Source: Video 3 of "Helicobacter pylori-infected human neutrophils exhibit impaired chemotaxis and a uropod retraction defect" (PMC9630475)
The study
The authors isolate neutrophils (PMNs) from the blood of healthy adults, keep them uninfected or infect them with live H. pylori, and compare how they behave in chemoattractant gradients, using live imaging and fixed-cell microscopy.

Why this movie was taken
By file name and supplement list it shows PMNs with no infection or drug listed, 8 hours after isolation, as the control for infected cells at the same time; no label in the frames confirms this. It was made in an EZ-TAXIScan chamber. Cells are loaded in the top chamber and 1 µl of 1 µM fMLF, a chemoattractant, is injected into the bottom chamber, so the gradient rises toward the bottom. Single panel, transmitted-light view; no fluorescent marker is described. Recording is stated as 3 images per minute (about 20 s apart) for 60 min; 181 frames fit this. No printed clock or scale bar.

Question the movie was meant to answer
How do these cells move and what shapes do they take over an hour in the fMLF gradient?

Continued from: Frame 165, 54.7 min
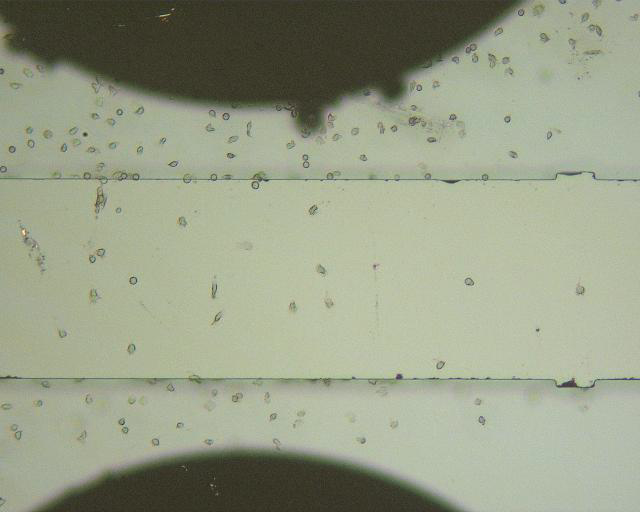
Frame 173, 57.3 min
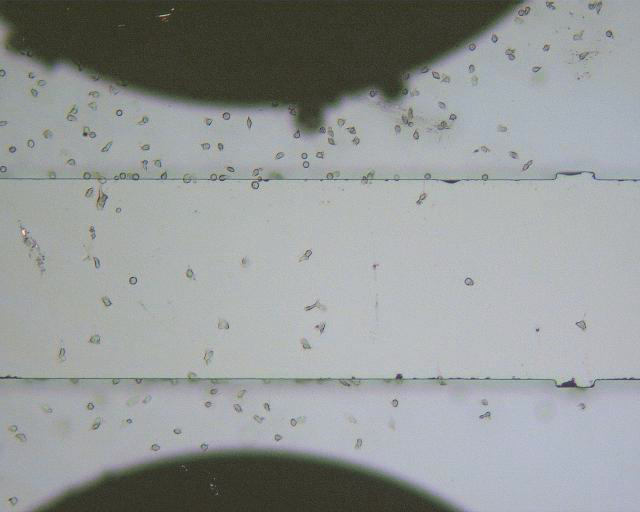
The neutrophils still climb fMLF at 57 min, most gaining about 18–26% of the terrace in 2.7 min, near the early pace. Two leaders reach or cross the far edge. Recruitment continues: one newcomer enters around 56 min and another by 57 min, while the same round cells stay fixed.

Attachment again separates good movers from poor ones. Of two adjacent cells at similar depth, one gains about 25%, while the other stays almost in place, elongating below a thin strand. This supports a tether or adherent rear, rather than lost signal. Behind them, a small cell slowly leaves the clump, so that clump is not wholly immobile.

The pale sheet contracts into a small body within about 20 s without advancing, then gains only 8%, so spreading alone did not limit it. Another cell broadens crosswise, sends one arm toward the source and compacts, probably resolving competing actin fronts; a neighbour becomes forked by 57.3 min.

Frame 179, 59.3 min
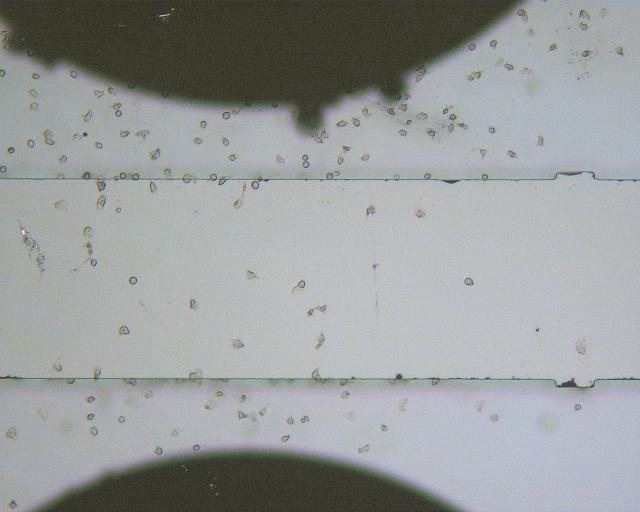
The neutrophils are still recruited and guided by fMLF at the end of the hour. At least three more cross the lip, and the better movers gain about 14–17% of the terrace in 2 min, close to the early pace. Two cells near the source reach the far edge, while the same round cells stay fixed. Slower neighbours gain only 6–9%, so cells still differ widely.

Front and rear coordination again limits some cells. The forked neutrophil stretches crosswise into an arch by 58.3 min, then contracts into two bodies joined by a short strand with almost no net gain. That fits competing actin fronts, though two adhering cells could look similar. The stalled cell in the file rounds up in place, its strand now off to one side. Near the lip, a tailed cell turns crosswise, rounds and re-spreads while gaining only 7%, perhaps held by its thin rear thread. One newcomer also trails a long tail toward the lip but keeps advancing, so a tail alone does not stop it.

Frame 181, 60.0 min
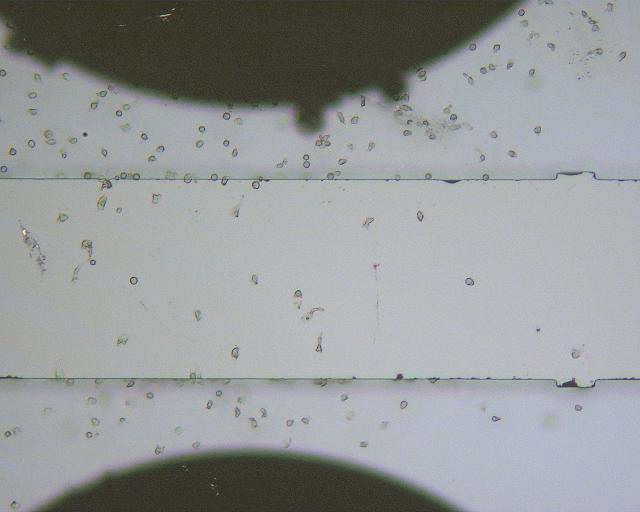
The neutrophils end the hour still polarizing and climbing fMLF: several gain about 6% of the terrace in 40 s, at least the early pace, and two leave it at the far edge. No new cell clearly enters, and the same round cells stay fixed.

Shape change again accompanies movement. One compact cell flattens into a pale sheet as it advances, while another pushes a pale, forked front ahead of a rounded body, consistent with actin protrusion preceding rear contraction. The arched, two-bodied cell gains almost nothing, so its competing ends remain unresolved.

In the file, the strand beside the stalled round cell thickens into a separate elongated body as material behind it shifts forward. It was probably a cell squeezing past rather than only the membrane tether I proposed.

Over the hour, these presumed controls keep their gradient sensing, and after a slower, more wandering middle period their speed is back near the early pace; the remaining variation is between individual cells, in responsiveness, steering and rear release.

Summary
Neutrophils sense fMLF, probably through FPR1, and crawl by coupling actin protrusion in front to myosin contraction and adhesion release behind; these molecular steps are known from other work. The main wave left the lip by 2.3 min, was about two-thirds across by 10 min and had largely crossed by 20 min. After a slow start it advanced at roughly 7% of the terrace per minute (near 19 µm/min for the usual 260 µm channel [PMC5374612]). From about 20 to 45 min, recruitment was a trickle. Some remaining cells veered, slid sideways or turned back, while others still climbed. From about 45 min, new entrants formed a second, smaller wave; many moved at close to the early pace until 60 min. Some neutrophils trailed tails or tethered bodies, which slowed them only when the rear failed to release. Several round cells, and one spread cell near the lip, stayed in place while others passed them, which argues against flow and favours active crawling.

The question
The movie answers it clearly for overall behaviour, partly for cell shape. Most neutrophils that enter the terrace climb toward fMLF: it is nearly empty at 0.0 min, and by 26.3 min many cells occupy the source well. The frames at 48.0 and 60.0 min show renewed occupancy, and the intervening frames show its advance. Shapes alternate among compact, tapered, thinly spread, forked and long-tailed forms, with protrusion often preceding rear contraction; 35.0 and 60.0 min show several. Fine ruffles and the uropod are poorly resolved, and crowded cells can resemble one divided cell. The control identity rests on the supplement list, and without infected cells this movie cannot show an infection effect.

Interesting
1. Neutrophils entered in two waves separated by a lull. Relay by LTB4, slow priming or simple supply from the crowded well could explain this. The pattern is clear here, the cause is not: the study's 4-hour control movie shows no comparable second rise near the lip, so it may be particular to this chamber. Repeats, BLT1 or LTB4-synthesis blockers, varied cell density and a tracer dye for the gradient would separate the explanations.

2. A previously motile neutrophil arrested. It had climbed to mid-terrace by 20 min, spread into a pale sheet from about 22 min, crept sideways by about 16% of the terrace width, rounded up by 37.7 min and then stayed fixed until 60.0 min. Apoptosis, exhaustion or firm adhesion could act. Its identity is secure, the cause unknown. Annexin V, a viability dye and a calcium reporter would test it.

3. Poor steering and rear release were reversible: the sideways wanderer turned toward fMLF near 41 min, a tail was shed by 15.0 min, and a tethered rear body was drawn in by 46.0 min before its cell moved on. Transient RhoA–myosin or integrin imbalance is plausible, with moderate confidence: in mouse neutrophils, reduced RhoA activation impairs rear retraction [PMC3808352], and in this study's 8-hour movie with the ROCK inhibitor Y-27632 most cells trail long tails and the band is only about a fifth of the way across at 10 min. Live RhoA, actin and integrin imaging, with mild β2-integrin inhibition, would test it.

